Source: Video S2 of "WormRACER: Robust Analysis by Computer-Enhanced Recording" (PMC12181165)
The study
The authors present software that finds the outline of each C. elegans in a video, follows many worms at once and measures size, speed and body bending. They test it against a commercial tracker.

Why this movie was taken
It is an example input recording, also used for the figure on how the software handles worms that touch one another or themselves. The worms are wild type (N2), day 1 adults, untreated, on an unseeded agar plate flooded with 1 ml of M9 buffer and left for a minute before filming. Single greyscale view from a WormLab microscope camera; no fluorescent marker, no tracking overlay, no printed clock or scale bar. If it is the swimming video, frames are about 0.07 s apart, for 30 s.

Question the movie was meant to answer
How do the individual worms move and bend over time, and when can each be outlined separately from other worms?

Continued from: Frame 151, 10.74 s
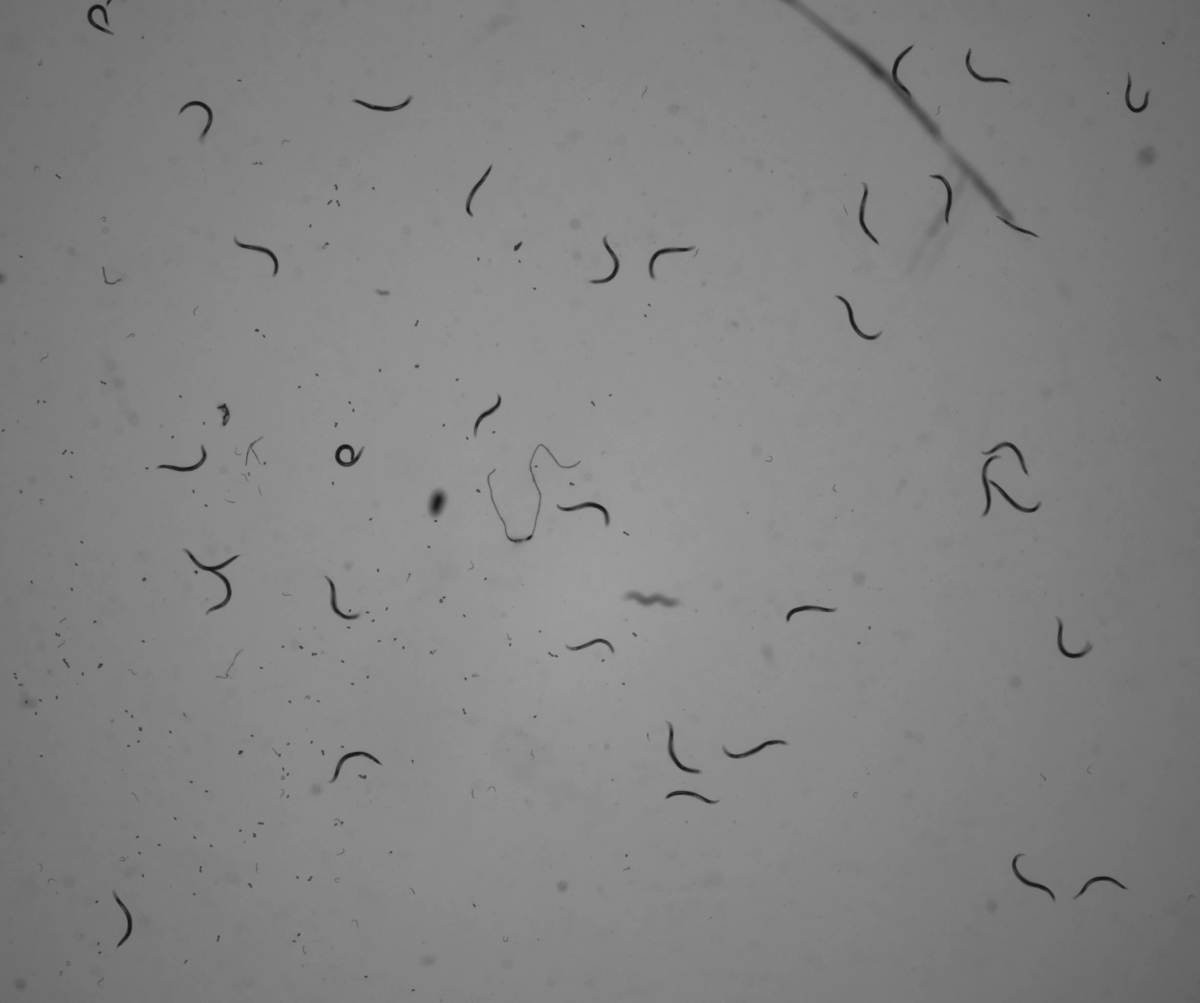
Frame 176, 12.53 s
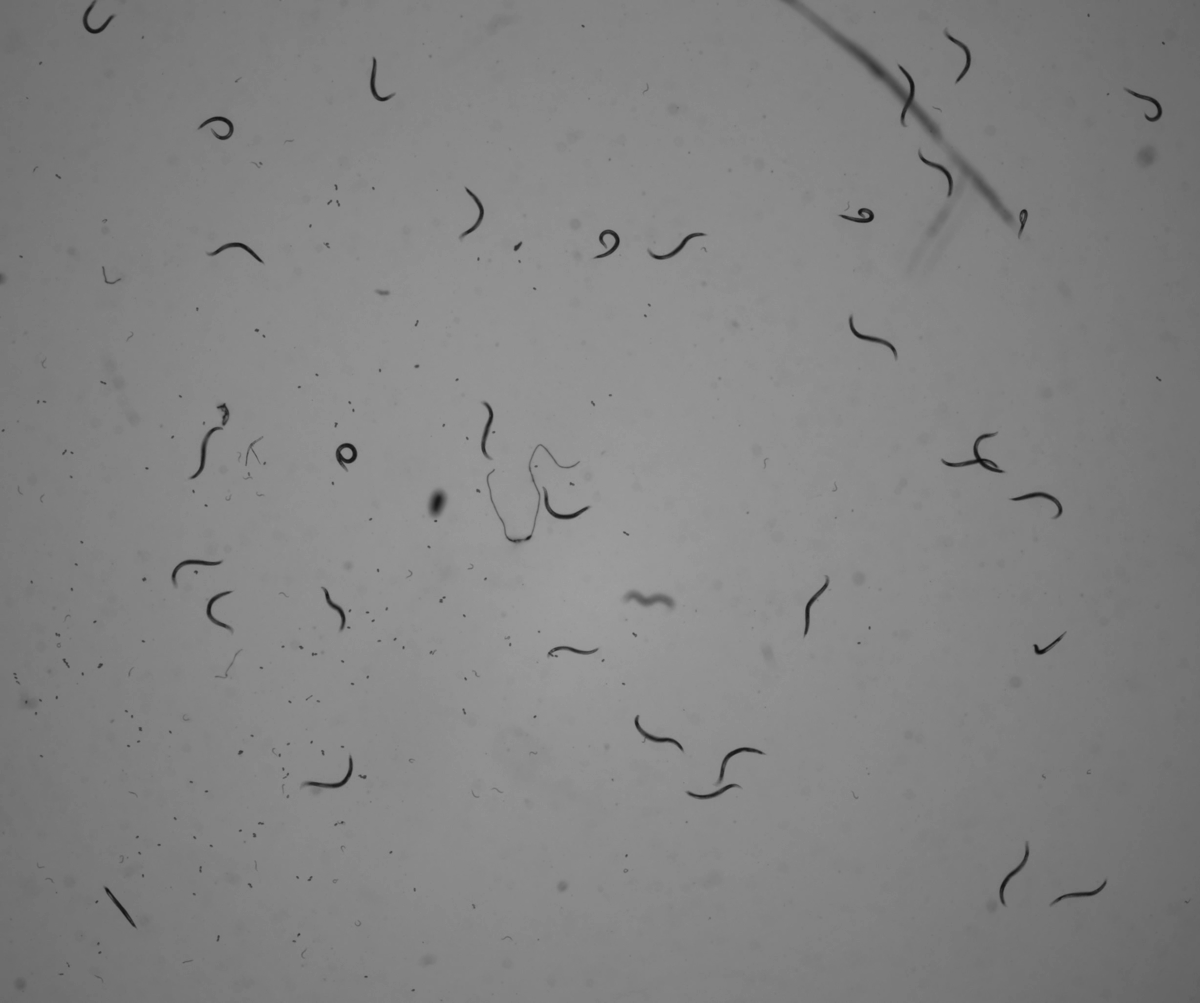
Contact among the swimmers proves reversible. The third adult pulls clear of the right-hand pair by 11.60 s and keeps reversing its bend, at about 1.4 Hz and with deepening bends by 12.5 s, so touching has left its dorsal-ventral alternation intact. The left pair also uncrosses by about 11.2 s, supporting passive entanglement over adhesion; the remaining right-hand pair stays crossed.

Several adults probably roll as they turn. The upper-left horizontal swimmer curls at 11.31 s, looks short and straight through 11.96 s, then bends along an axis about a quarter turn away. The right adult of the upper-centre pair shortens similarly before an S returns. A straight outline can therefore mean bending seen edge-on, not relaxed muscle. In other work, about 30% of day 1 wild types swimming over agar mix left-right bends into their beat and flip over as they do so (PMC12593005); these views fit that, though no vulva is resolved here to prove a flip.

The adult left of the dark blob uncoils by 11.1 s, bends once to the opposite side near 11.6 s, then rings again by 12.3 s, about 1.65 s after its last closure. The same-side ring thus returns once per cycle. The worm below the scratch also folds, reopens and loops along a new axis.

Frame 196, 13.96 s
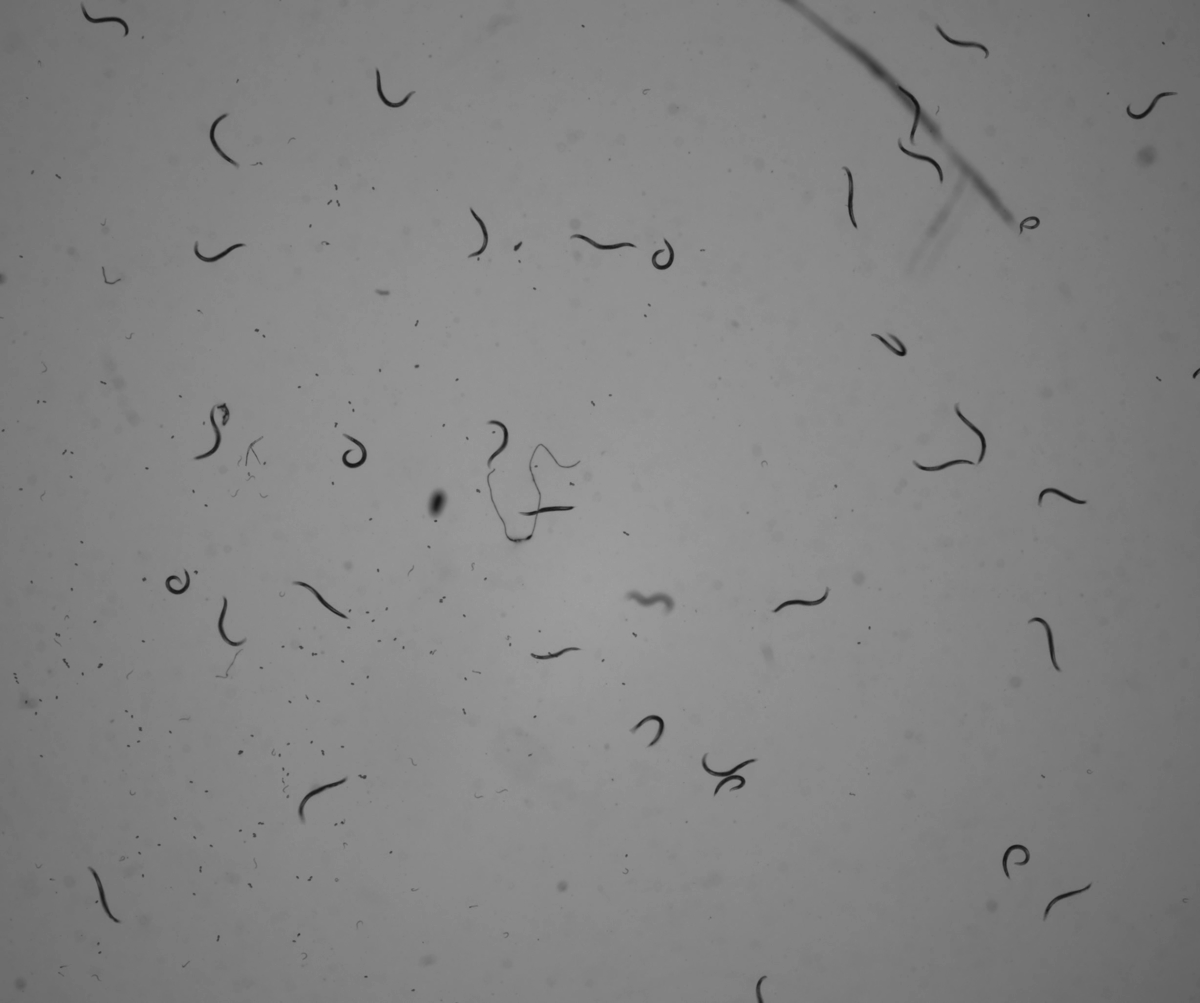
The adults keep alternating dorsal and ventral contraction, but individuals deepen and hold one phase for very different times. The small-amplitude swimmer below the blurred worm reverses its bend throughout, at about 1.75 Hz. By contrast, the left adult of the upper-centre pair stays looped from about 12.4 through 13.25 s, well over an ordinary half-beat, then opens through an S to nearly flat. Its neighbour curls only as it opens, so coiling is not synchronised. The adult at far upper right now rings as well, briefly, from about 12.75 to 13.0 s.

The adult left of the dark blob uncoils by 12.9 s, bends once to the opposite side near 13.3 s and is nearly closed again by 13.96 s. A ring returning after every opposite bend suggests a rhythm with one half-cycle exaggerated, perhaps by a stronger one-sided drive, though posture cannot identify the circuit.

The right-hand pair slides from crossing to end contact, while the lower central pair parts and touches again, both still bending. Two adults now protrude at the bottom and right edges, where clipped bodies also prevent full outlines.

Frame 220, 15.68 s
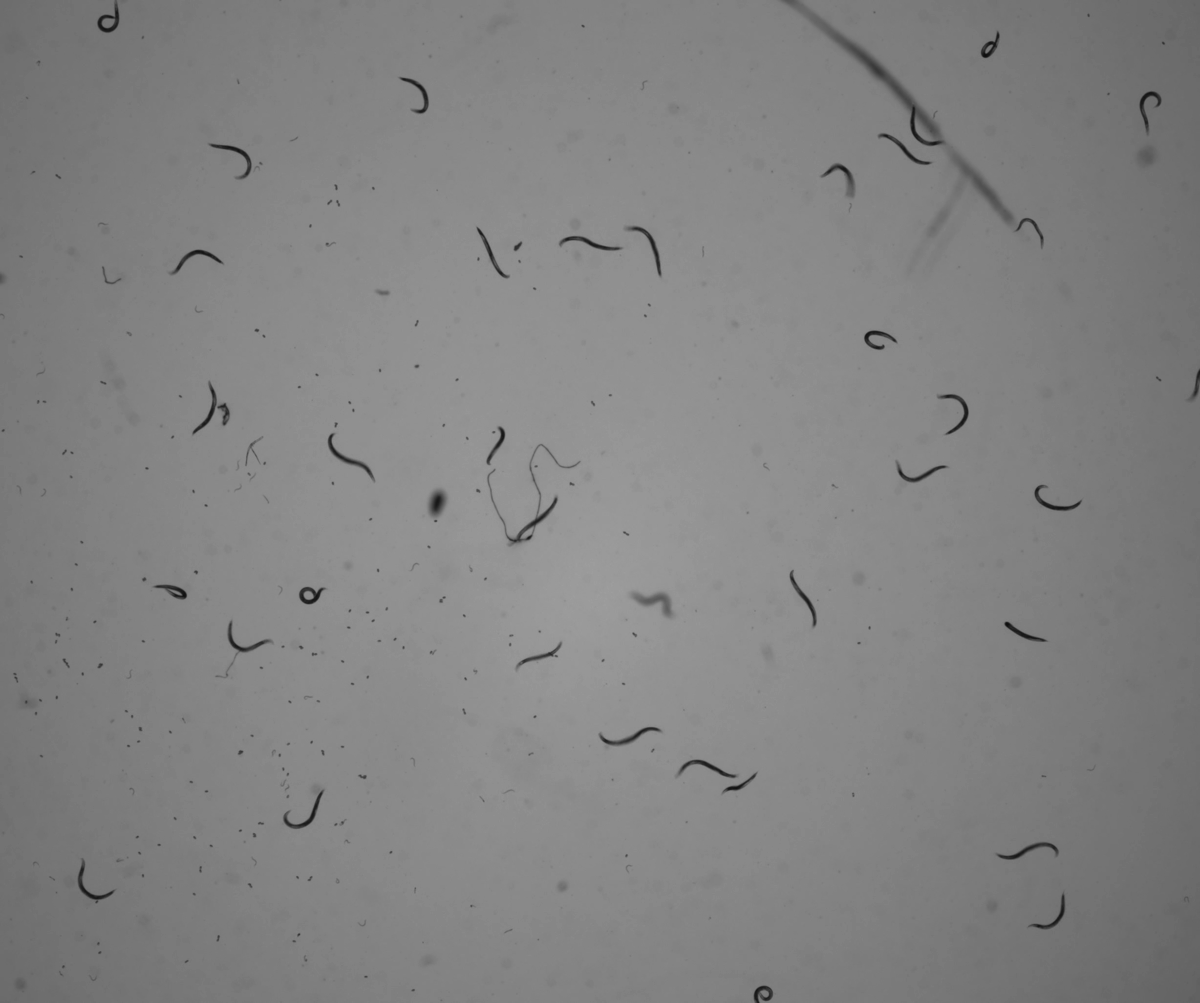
Coiling looks like one stretched phase of the beat, and in the most regular coiler that phase is lengthening. The adult left of the dark blob is closed from about 14.1 to 14.7 s, then releases one end at 14.82 s, bends to the opposite side near 15.3 s and lies in an open S by 15.68 s. Its closures first came about 1.5 s apart and held for 0.4 s; this one came 1.8 s after the last and held for about 0.7 s. The far-upper-right adult likewise bends to the opposite side and rings again from 14.25 s, 1.5 s after its first ring. The adult below the coiler hooks one end at 14.82 s and closes into a ring by about 15.4 s, so one-sided contraction probably spreads from one end.

The adult above the fibre shrinks to a short, straight silhouette by 15.39 s, then shows an S. Body length cannot change that fast, so it probably tilted toward the camera.

The right-hand pair separates clearly by 15.39 s, both still bending. The lower central pair keep sliding against each other, and the adult among the fibre loops bends along it, blurring its outline.

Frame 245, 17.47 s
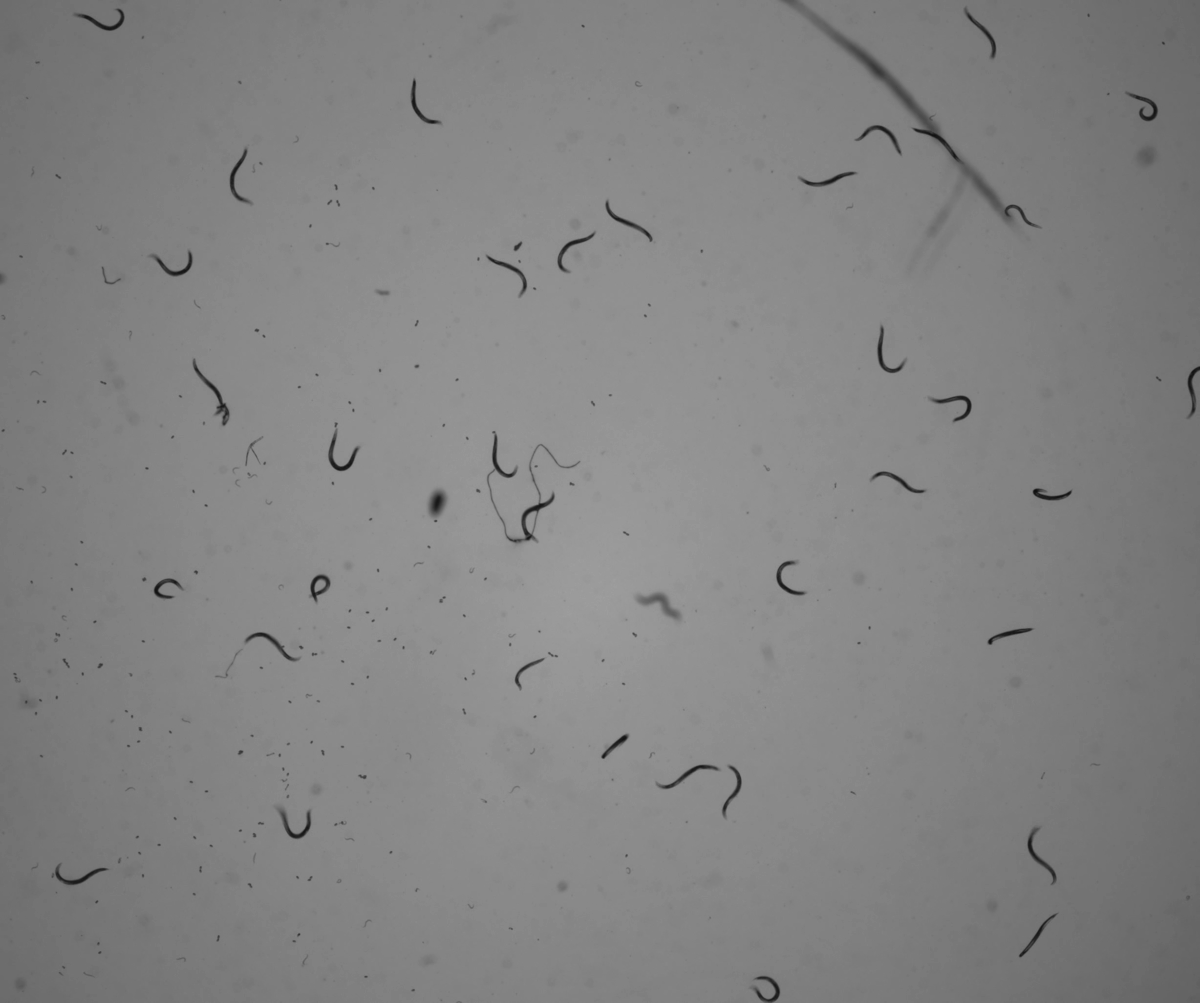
Coiling recurs in several adults, each on its own schedule. The adult left of the dark blob closes again from 16.1 to 16.75 s, two seconds after its previous closure, then swings through an S to a deep U on the opposite side by 17.4 s. The far-upper-right adult shows the same alternation of ring and opposite bend, ringed at 15.8–16.25 s and open between. The adult below the first coiler does the opposite of its neighbour, opening into an S by 16.6 s while that worm is ringed and closing again by about 17.2 s, and the bottom-edge adult uncoils, straightens and recoils. Because they are out of phase, a shared stimulus is an unlikely trigger; each worm's own motor state probably sets the timing.

A milder version appears in the lower-left swimmer, until now a steady beater. From 15.7 s it holds one side in a deep C for about half a second, flips briefly to a shallow opposite bend, then holds the same side again, just closing near 17.3 s. Lopsided, slowed bending thus grades from a long C to a full ring.

The left adult of the upper-centre pair bends oppositely at 15.97 and 16.25 s, then turns onto a diagonal axis. The adult among the fibre loops keeps one end by the fibre, so it may be snagged. The lower-central swimmer ends short and straight, probably tilted, while the two worms beside it still touch.

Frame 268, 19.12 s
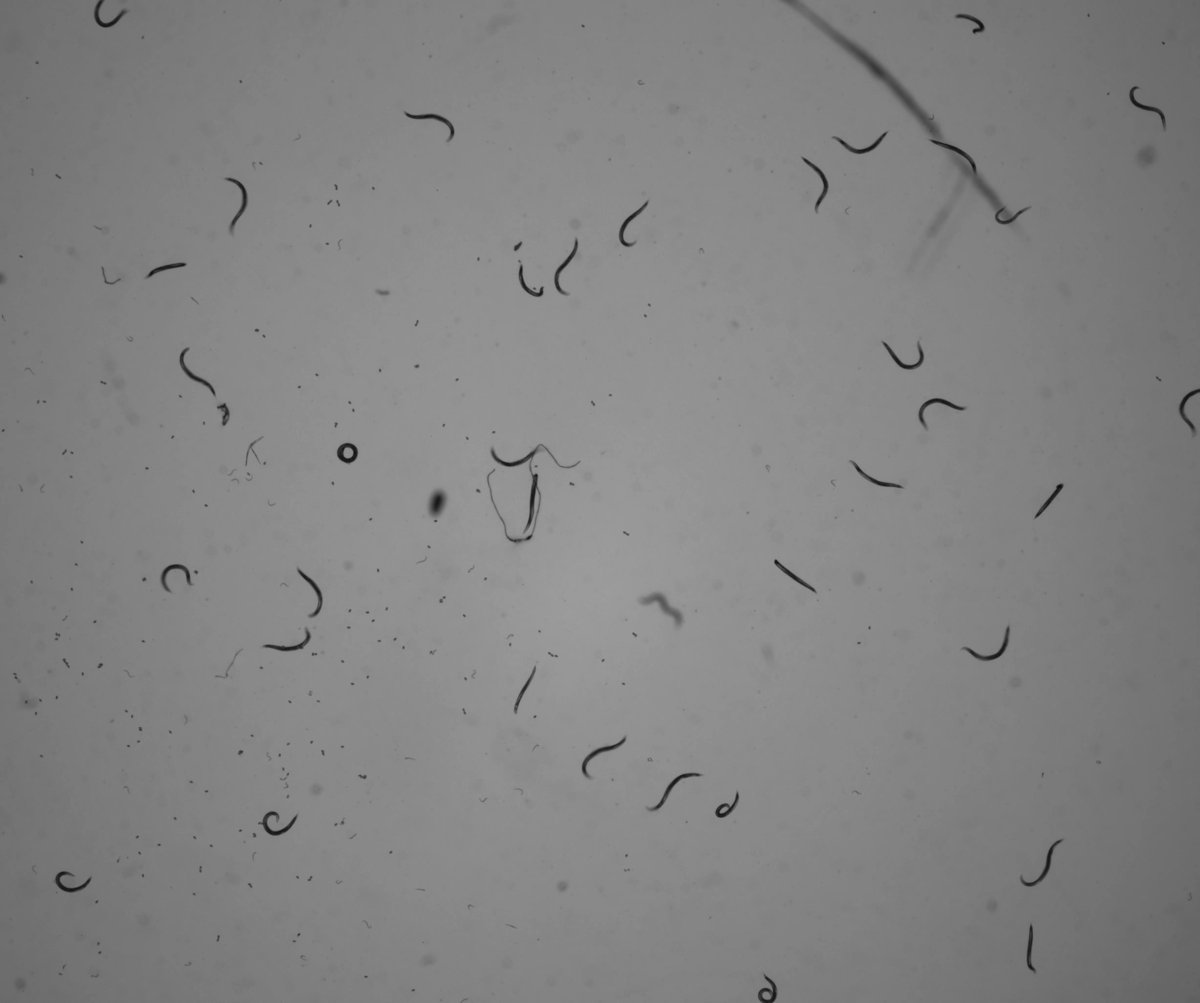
The adult left of the dark blob shows its most sustained coil so far. It passes from a U on one side through a shallow S, closes into a ring on the other by about 18.2 s and is still closed at 19.12 s, three ordinary half-beats. Muscle on one side probably stays shortened along almost the whole body, delaying the opposing phase, though which side and which neurons cannot be seen. Its cycle keeps stretching: this closure began about 2.1 s after the last. The far-upper-right adult was ringed from 17.5 to 18.2 s and then bent the opposite way, so it follows a similar slow cycle at its own timing. The bottom-left adult and lower-left swimmer also hold deep Cs between brief opposite bends.

Other coils are brief: the right adult of the lower central trio rings around 18.1–18.33 s, opens into an S, and rings again by 19.12 s. The right adult of the upper-centre trio loops at 17.76 s, then lies roughly a quarter turn away by 18.33 s, again linking deep bends to reorientation.

Ordinary alternation continues nearby: the lower adult of the right-hand pair arches the same way at 18.04, 18.6 and 19.2 s with opposite bends between, about 1.75 Hz. The lower central swimmer regains its length as an S, so its short outline was indeed a view effect.

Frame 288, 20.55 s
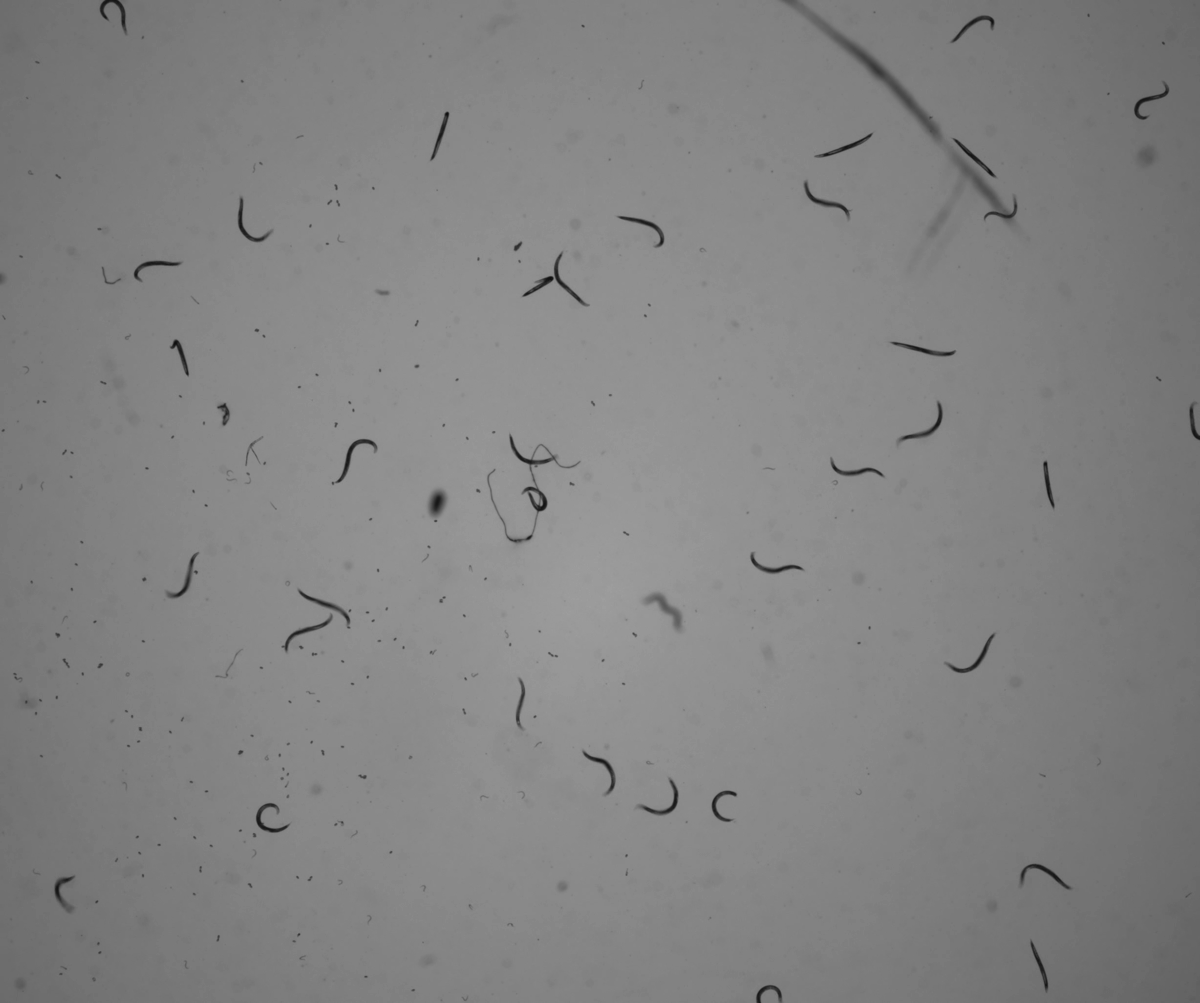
The longest coil so far ends abruptly. The adult left of the dark blob stays ringed until about 19.65 s, 1.5 s after it closed, then is a shallow S by 19.83 s and soon curves the other way. Holding the coil for some five ordinary half-beats and opening it within about 0.2 s, straight into an S, suggests that the next opposite half-wave unrolls the body, rather than muscle slowly relaxing. The far-upper-right adult runs a similar sequence on its own schedule: it curls from an opposite bend, stays ringed from about 19.5 to 20.2 s, longer than its earlier rings, then opens into an S.

Alternation elsewhere is steady: the swimmer below the right-hand pair reverses its bend from 19.33 to 20.55 s, about 2 Hz. The adult above the blurred worm looks straight until 19.33 s, then bends to alternate sides, so it probably rolled into view.

The lower adult among the fibre loops swings its axis, folds and rings by 20.55 s, which makes tight snagging less likely. The upper-centre pair touches again, merging outlines.

